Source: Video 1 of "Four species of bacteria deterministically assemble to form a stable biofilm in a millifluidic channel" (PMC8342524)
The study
The authors grow four bacterial species together, Bacillus thuringiensis (Bt), Pseudomonas fluorescens (Pf), Kocuria varians (Kv) and Rhodocyclus sp. (Rh), in a PDMS-and-glass channel (1 mm x 1 mm, 30 mm long) fed with medium at 1 mL/h at 30 °C, and follow by live microscopy how the surface-attached community develops.

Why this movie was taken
It is the basic record of the four-species community. Left panel: bright field, all cells. Right panel: same field in epifluorescence, Bt-FAST in green and Pf-mCherry in red; overlap looks yellow. Kv and Rh are unlabelled. Focus is on the channel bottom (20x objective), but fluorescence is collected from the whole channel height. The field, about 330 x 430 µm, runs from the channel edge (left) towards the middle. One frame per 10 min, about 37 h, starting right after injection of the bacteria. The fluorescence display is set to favour mCherry in the first half, so later brightness may saturate.

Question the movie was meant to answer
How do the amount and the location of the attached bacteria, overall and for Bt and Pf, change over time?

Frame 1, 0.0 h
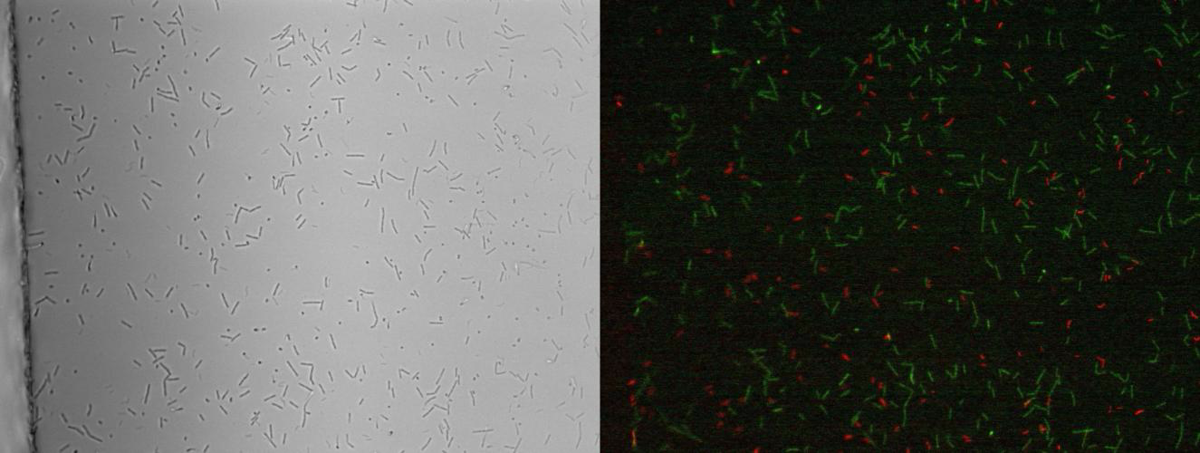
Four species have just been seeded on the floor of a flow channel, and the experiment asks which of them hold the surface, and where. Medium at 1 mL/h through a 1 mm² section replaces the channel's 30 µL about every two minutes, far faster than bacteria divide. Lasting residents must therefore attach and grow there, while unattached cells and offspring are carried off. Shear is weakest near the side-wall corner, and PDMS lets oxygen in, so wall and floor may offer different niches. Bt-FAST reports Bt through a tag that needs an added fluorogen but not oxygen; mCherry in Pf needs oxygen to mature and levelled off early in growing E. coli biofilms [PMC6037777], so it may under-report Pf once the film is dense.

At present the community is a sparse scatter of individual cells with mostly bare surface between them, and no microcolonies or visible matrix. Bt dominates the visible biomass as long rods, many in kinked pairs or short chains, as expected when daughters stay joined after division. Pf appears as fewer, shorter rods, spread among Bt and along the wall. About a hundred compact dark dots in bright field carry neither FAST nor mCherry signal, so they are unlabelled cells: probably Kv cocci, though Rh seen end-on is not excluded. One frame cannot show which cells are firmly attached and which have merely settled.

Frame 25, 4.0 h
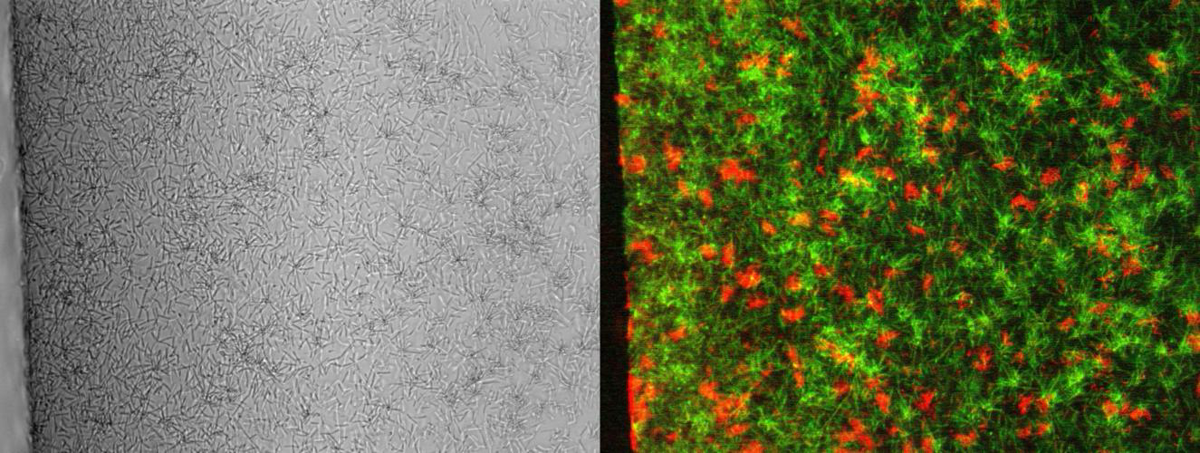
Bt and Pf are colonising the floor in different ways. Pf stays where it first landed: many of the original cells can be followed in place as each grows into a compact microcolony. They were therefore firmly attached from the start, and their daughters stay beside them, so these colonies are probably clonal.

Bt instead spreads as an open mesh of rods over most of the floor. Its initial chains rearrange within the first hour and none of their pattern is left by 2 h, so division is probably combined with movement, detachment and resettling. From about 1 h, Bt gathers into star-like clusters, and these form around the unlabelled dark dots present at seeding: the dots start with no extra Bt, but by 1.5–3 h hold almost twice the Bt signal of random spots. Bt is therefore probably adhering to Kv, building asters on anchored Kv cells, rather than simply sticking to itself. Bt grown alone makes no such stars at this age, which supports a role for a partner species.

After about 2.7 h, both signals rise and blur near the side wall, where Pf also forms a rim, about twice as bright as mid-channel by 4 h. This fits growth up the sheltered, oxygen-supplied wall, though neither cause is tested here. Overlap at some Pf colonies may only mean Bt lies above them.

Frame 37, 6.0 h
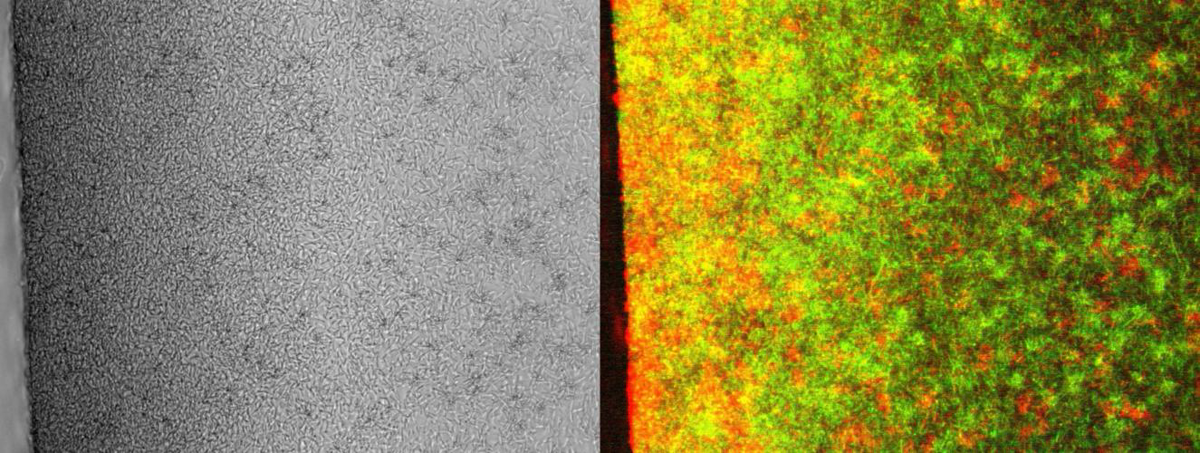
The community is closing over the floor and is now building biomass fastest toward the side wall. Bright field shows the open Bt mesh filling into a near-continuous carpet of cells, so floor space is running out and further gain probably has to go into layers or up the wall.

Pf shows the steepest wall preference: its signal climbs first in the strip against the wall and by 6 h is about 2.5 times that of mid-channel, spreading between its colonies from about 5 h. Bt gains over a broader zone, fairly evenly across the 150–200 µm nearest the wall from about 4.4 h. Bright field darkens on the same side, supporting real accumulation, although out-of-focus light from cells on the wall could broaden the band. Shelter from shear and oxygen through PDMS remain plausible, untested causes.

Pf colonies stay in place but widen little, then lose their outlines. Their cells may be dispersing, or be veiled by overlying growth. Farther toward mid-channel, Bt clusters and some compact Pf colonies persist, so those too are anchored.

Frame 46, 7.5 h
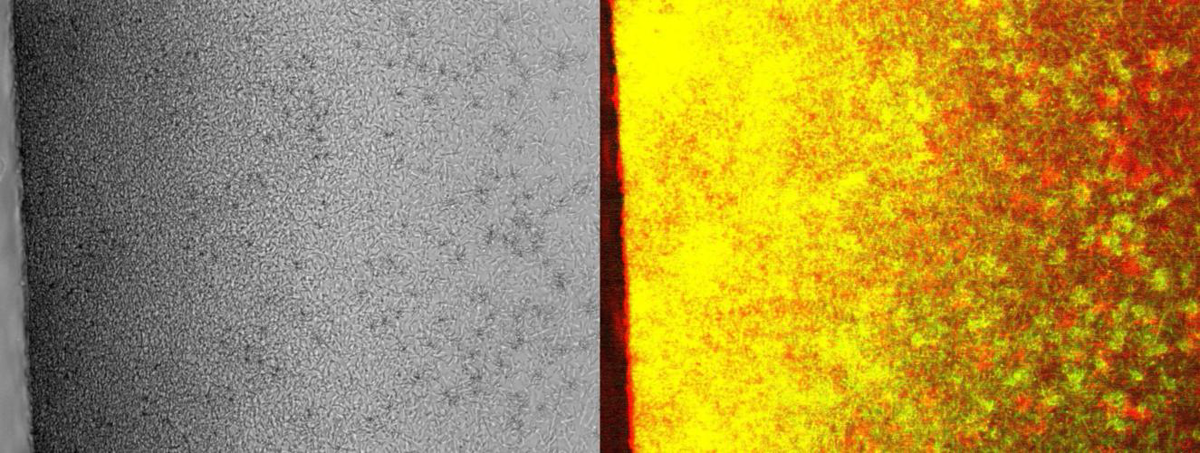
Pf is now the faster-gaining partner, becoming a diffuse population rather than only a set of colonies. A less sensitive display of the same recording shows its signal roughly doubling since 6 h at every distance from the wall, with the largest absolute gain at the wall. Many colonies fade into this background without clearly widening, which favours cells leaving them, new settlers filling gaps, or growth on walls and ceiling; mCherry maturing in older cells could also contribute.

Bt gains only about a third near the wall and none in mid-channel over the same time. The apparent advance of strong Bt–Pf overlap from about 100 to 200 µm from the wall is therefore mainly Pf rising over Bt already there, exaggerated by display saturation. Bright field darkens further near the wall, but modestly.

Toward mid-channel, Bt's mesh looks sparser while its clusters remain in place, rounder and more distinct, some ring-like. Pf may be taking over the space between them, with adhesion, probably to Kv, holding the clustered Bt. Growth of Kv and Rh themselves cannot be assessed.

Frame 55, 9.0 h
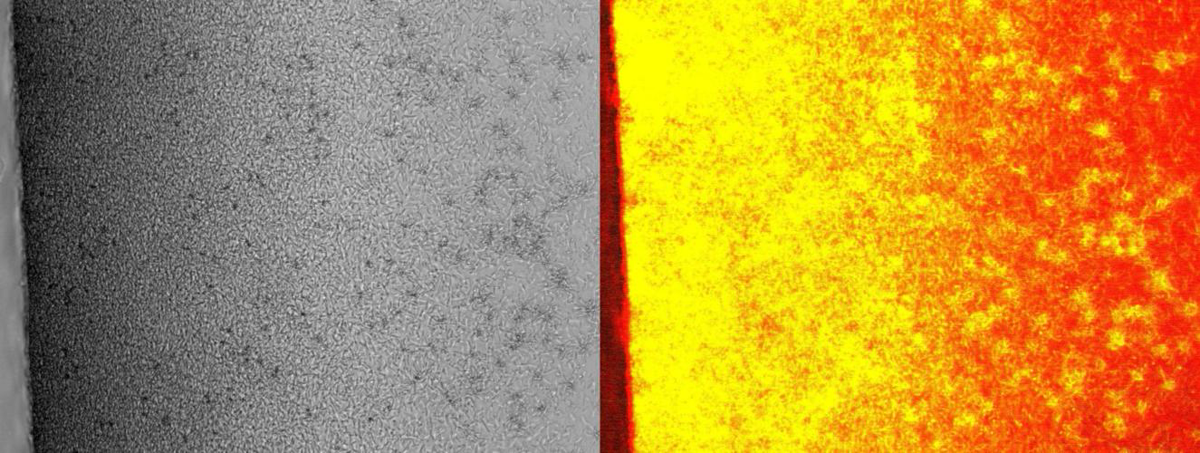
Pf keeps gaining across the whole channel, and much of the gain may lie above the floor. Since 7.5 h its mCherry signal has risen about 1.6-fold at the wall and twofold toward mid-channel, as a smooth haze in which the last colonies lose their contrast. The main display makes Pf look uniform by 9 h because it saturates; the less sensitive one still shows over twice as much at the wall as in mid-channel. Bright field shows no matching thickening toward mid-channel: the floor between clusters looks smoother, with fewer distinct rods. Growth on the ceiling or in upper layers therefore fits better than Pf filling the floor.

Bt's clusters hold their positions in both views, while its mesh between them thins toward mid-channel. Because bright field also shows this, masking by Pf is not the explanation; loose Bt is probably being washed off or drawn into clusters, with adhesion retaining the rest. Nearer the wall Bt still rises slightly and reaches its early maximum at about 9 h, with only slight further bright-field darkening.

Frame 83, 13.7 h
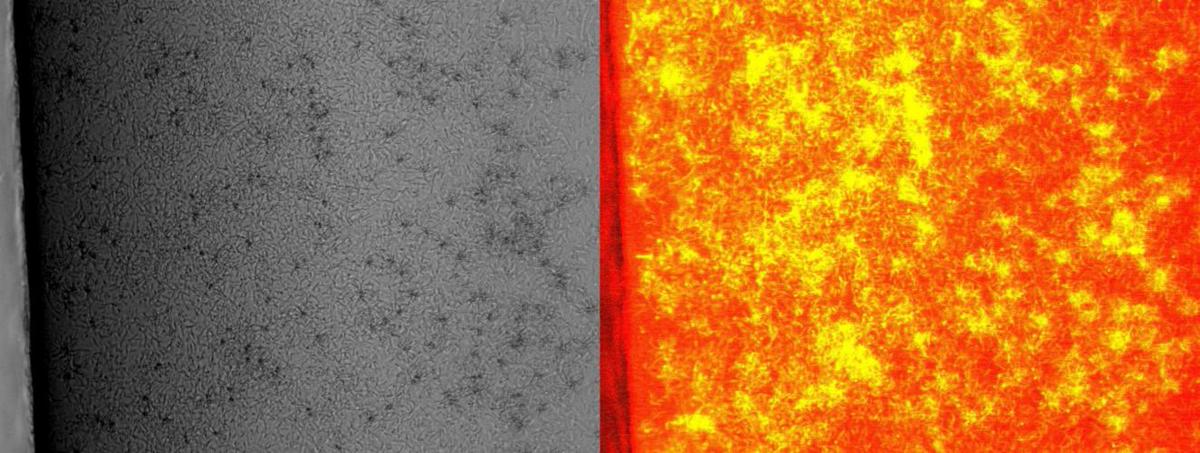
Bt is losing ground where it had been densest, just as Pf reaches a plateau. From soon after 9 h the strong Bt signal near the wall breaks into patches, and by 13.7 h it has fallen by more than half within 60 µm of the wall and by about 40% out to 150 µm. Bright field shows the rod carpet there loosening too, opening smooth cell-poor gaps, so real cell loss or dispersal is likely. Weaker FAST labelling could add to the drop, but bright patches argue against a uniform fluorogen shortage. A recording of Bt alone shows no such drop at this age, which points to the community, though its film matures later. Competition with Pf, nutrient or oxygen depletion, or lysis are possible, untested causes.

Bt clusters keep their positions. Toward mid-channel several fill in or join by 13.7 h, rods return to some smooth patches and Bt rises slightly, so it becomes more evenly distributed across the floor.

Pf signal about doubles toward mid-channel between 9 and 11 h, gains about half near the wall, then stays flat apart from a thin rim brightening at the wall at about 12.5–13 h. Bright field nevertheless keeps darkening, with a deep shadow along the wall after about 12 h. Biomass is probably still building on the wall and ceiling, either as unlabelled Kv or Rh or as Pf whose mCherry matures poorly as oxygen runs short.

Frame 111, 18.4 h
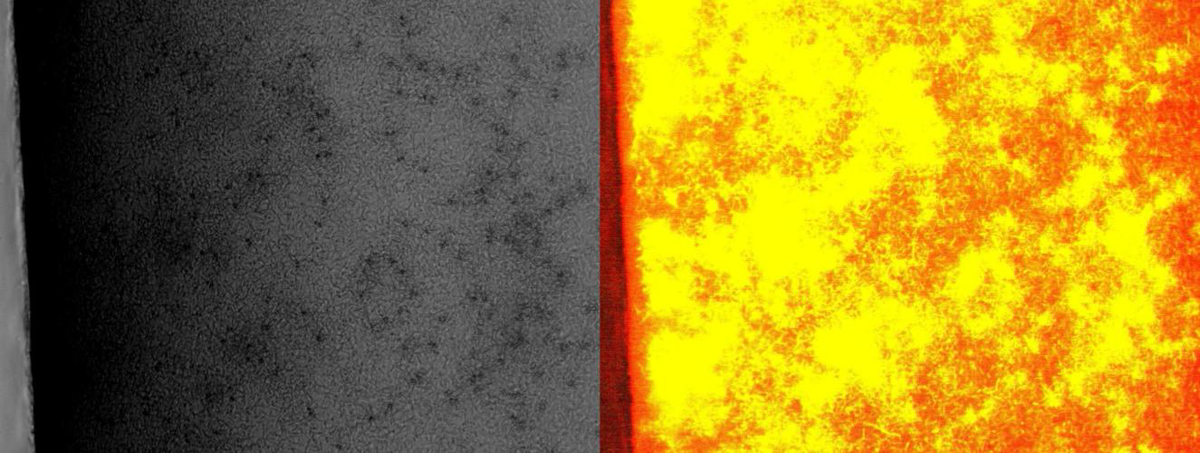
Bt is rebuilding, so its decline after 9 h was a temporary setback, not a lasting loss. The recovery is strongest around anchored clusters and beside the wall: from about 16 h these patches brighten, expand and merge, leaving Bt strongest on the wall side. The largest patches match areas that darken in bright field, where individual rods become harder to resolve, so cells are probably piling into layers; stronger FAST labelling alone would not explain this. Surviving clusters probably seed the regrowth, perhaps helped by recapture of drifting cells.

At 14.7 h a large, blurred mass enters the field near the wall. It creeps along the wall for about 40 minutes, covering the floor out to roughly 200 µm, then is at the opposite edge of the field by 15.6 h and gone by 15.7 h, with the clusters beneath still in place. It is rich in Bt with very little extra Pf signal. It was probably a biofilm clump detached upstream and dragged slowly along before release.

Pf signal meanwhile sags by about 15–25% between 13.7 and 16.4 h, near the wall and in mid-channel, then recovers by 18.4 h except in a thin strip against the wall. Pf cells may have been shed, or mCherry maturation may have slowed as oxygen fell; the film's recovery does not separate these.

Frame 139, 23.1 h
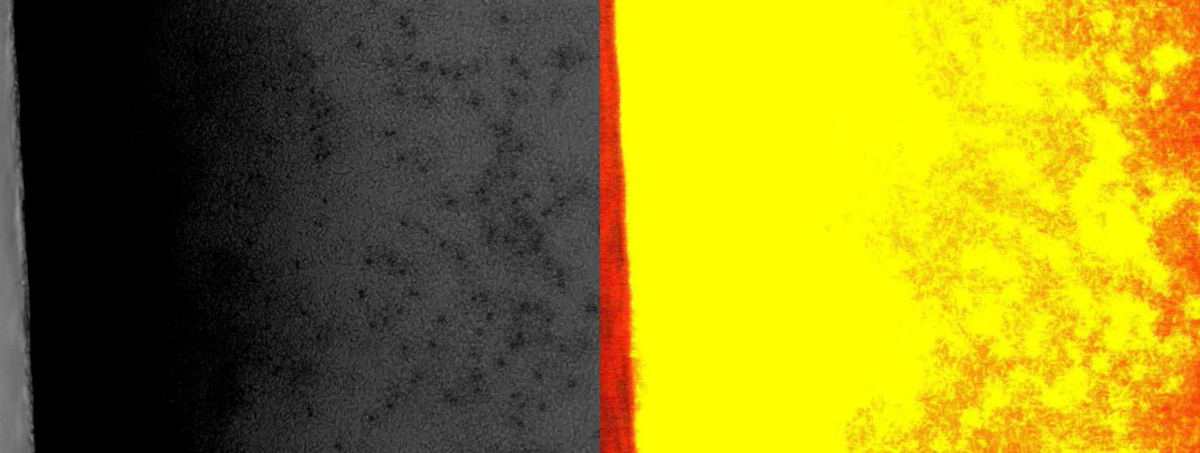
Bt has turned its patchy recovery into a continuous bank along the side wall, while Pf rises across the whole channel. The gaps between Bt's wall-side patches close fastest from 18.4 to about 20.8 h. A less sensitive display shows the densest Bt confined to roughly the first 110 µm from the wall, with Bt there more than doubled, and only a modest rise toward mid-channel. Bright field keeps darkening: the near-opaque belt widens from about 30–40 to 105–115 µm from the wall, hiding the floor cells. Biomass is therefore probably still building in layers and up the wall, through growth and perhaps recapture; unlabelled Kv or Rh may contribute.

Pf signal roughly doubles at all distances, so Pf is growing alongside Bt. It is brightest about 100–250 µm from the wall, just outside the densest Bt, and weaker against the wall. Pf may be less abundant within the Bt bank, but poor oxygen supply there could also slow mCherry maturation.

Toward mid-channel, anchored clusters hold position and the floor changes little. The modest Bt rise between them by 23.1 h may include cells above the floor, while the far margin stays comparatively Bt-poor.

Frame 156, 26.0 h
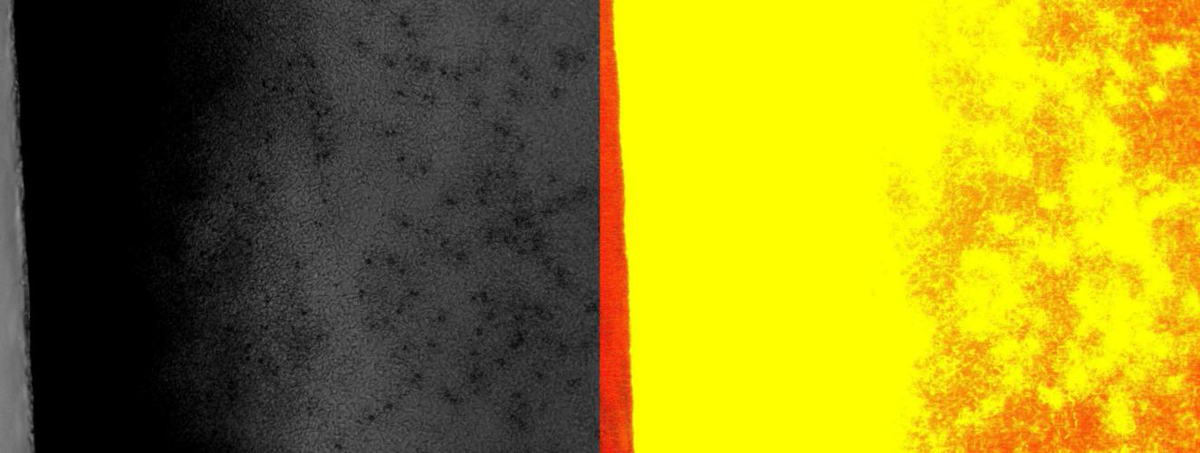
The bank first thickens and then loses its outer material, so its edge is not yet firmly held. Dense Bt extends from about 110 to 160 µm from the wall by 25.1 h, and weaker Bt signal farther out also rises. After 25.4 h that outer signal falls by about 10–20%, while the dense Bt core keeps its width. Bright field darkens and then clears about 100–200 µm from the wall, exposing floor rods again. The near-opaque belt itself begins to retreat at 25.8 h, unevenly along the wall, from about 130 to 105 µm by 26.0 h. Loss of cells seen in both views argues against a change in FAST labelling alone. Growth or recapture probably built a loose upper layer, which shear or active dispersal then removed.

Anchored clusters keep their positions, while a diffuse dark halo around some near 24 h has largely gone by 25.4 h. By 26.0 h Bt remains in patches separated by Bt-poor gaps, supporting firm attachment at the clusters.

Pf signal climbs until about 24.8 h, then slips by roughly 10% beyond 150 µm from the wall while still rising beside it. Pf therefore shares in the outer loss, and small Pf-rich patches appear over the floor by 26.0 h.

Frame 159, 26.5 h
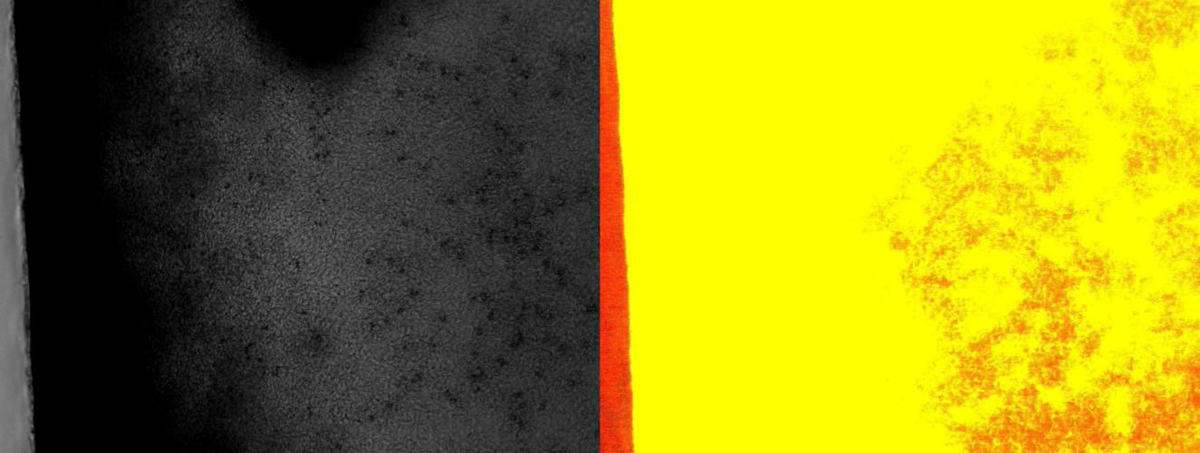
The biofilm is now shedding large, cohesive pieces, and one of them briefly lodges over this floor. By 26.1 h an opaque mass with soft, out-of-focus edges covers about half the field, mostly mid-channel. The mass keeps nearly the same outline at 26.3 h. At this flow, about 0.3 mm/s on average, a free clump would cross the field in seconds, so it was probably snagged or tethered. By 26.5 h most has gone, leaving one dark lobe. A less sensitive display shows both Bt and Pf signal strongly raised in the mass, so it is a mixed piece of biofilm carrying both species.

The same Bt clusters reappear in their former positions, so the passing mass did not strip them away. It is therefore probably detached biofilm from upstream, the wall or the ceiling, rather than local growth.

Beside the wall, the opaque belt loses about another 25 µm, to roughly 80 µm, again exposing cells. That retreat was already under way before the mass appeared, so the mass did not start it; local sloughing is likely, possibly sped up by diverted flow. Dense Bt signal persists where the belt has cleared, so a Bt-rich layer stays on the floor after the upper material leaves.

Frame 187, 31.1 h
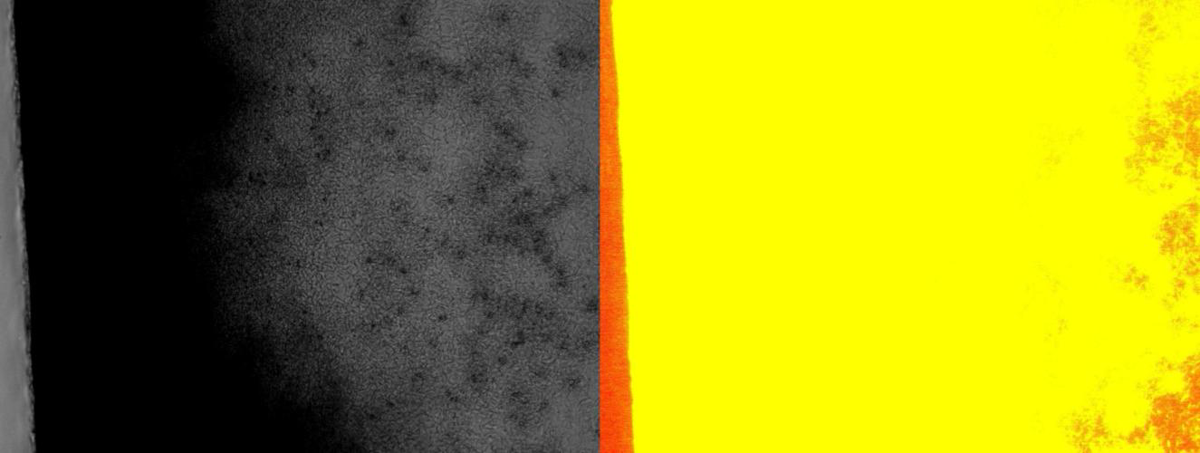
The biofilm recovers from shedding by rebuilding outward from the side wall, with both labelled species gaining. Bright field shows the near-opaque belt advancing from roughly 80 to 140 µm wide, and farther at one end. The dense Bt zone widens from about 160 to 205 µm from the wall in the less sensitive display. Pf signal rises most in the 150 µm nearest the wall, where it had lagged, until it saturates even there; mid-channel Pf gains about 10–15%. The bank is now a mixed Bt–Pf film. Growth in layers and capture of drifting cells could both contribute.

Mid-channel stays dynamic. The lobe left at 26.5 h shifts slowly toward mid-channel over about an hour before it goes. A diffuse, Bt-rich haze spreads over the floor from about 26.8 h, is densest at 27.8–28.1 h, and has largely cleared by about 29 h. It adds Bt signal without extra Pf, so it differs from the mixed mass at 26.1 h and is probably Bt-rich material held above the floor, then lost.

Beneath it, anchored clusters keep their positions and appear thicker, with several joined into branching ridges by 29.6–31.1 h. Toward mid-channel, smooth patches with few rods lie between them, so attachment there remains concentrated at old anchor sites.

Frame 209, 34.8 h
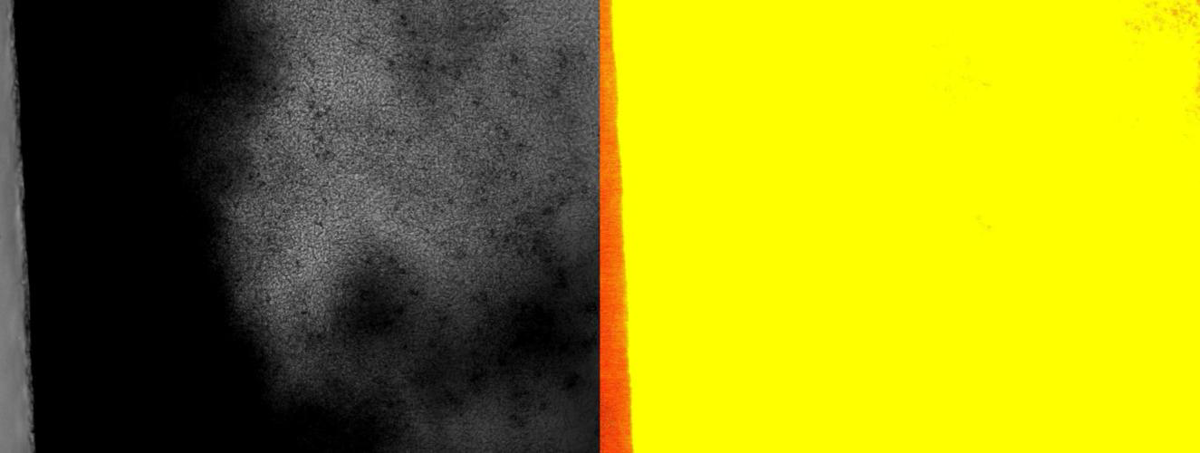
The attached community holds its wall-side biomass while looser material farther out comes and goes, and Pf declines in mid-channel. Bright field keeps the near-opaque belt roughly 130–170 µm wide along most of the wall, but it pulls back by about 15–20 µm between 32.6 and 33.1 h. The floor just outside the belt also brightens, revealing a dense carpet of cells, and small Bt-poor gaps open there. Over the same half hour Pf signal toward mid-channel falls by about a tenth, reaching roughly 30% below its 31.1 h level by 34.5 h, while Bt there shows no lasting loss. Loss of Pf-rich upper layers is the likely cause; mCherry saturates in the belt, so Pf there is unreadable.

The loss coincides with a series of passing clumps, each seen for ten minutes or so. A Bt-rich cloud shades mid-channel at 32.3 h, a small Bt-rich clump sits over the clusters at 32.6 h, and a broad Pf-rich cloud crosses at 32.8 h. Another small clump touches the mid-channel edge at 34.2 h and is gone by 34.3 h. At 34.8 h large blurred lobes, rich in both Pf and Bt, shade the floor and nearly close the Bt-poor gaps. The clumps differ in composition, so they probably come from different parts of the film. Anchored clusters stay in place.

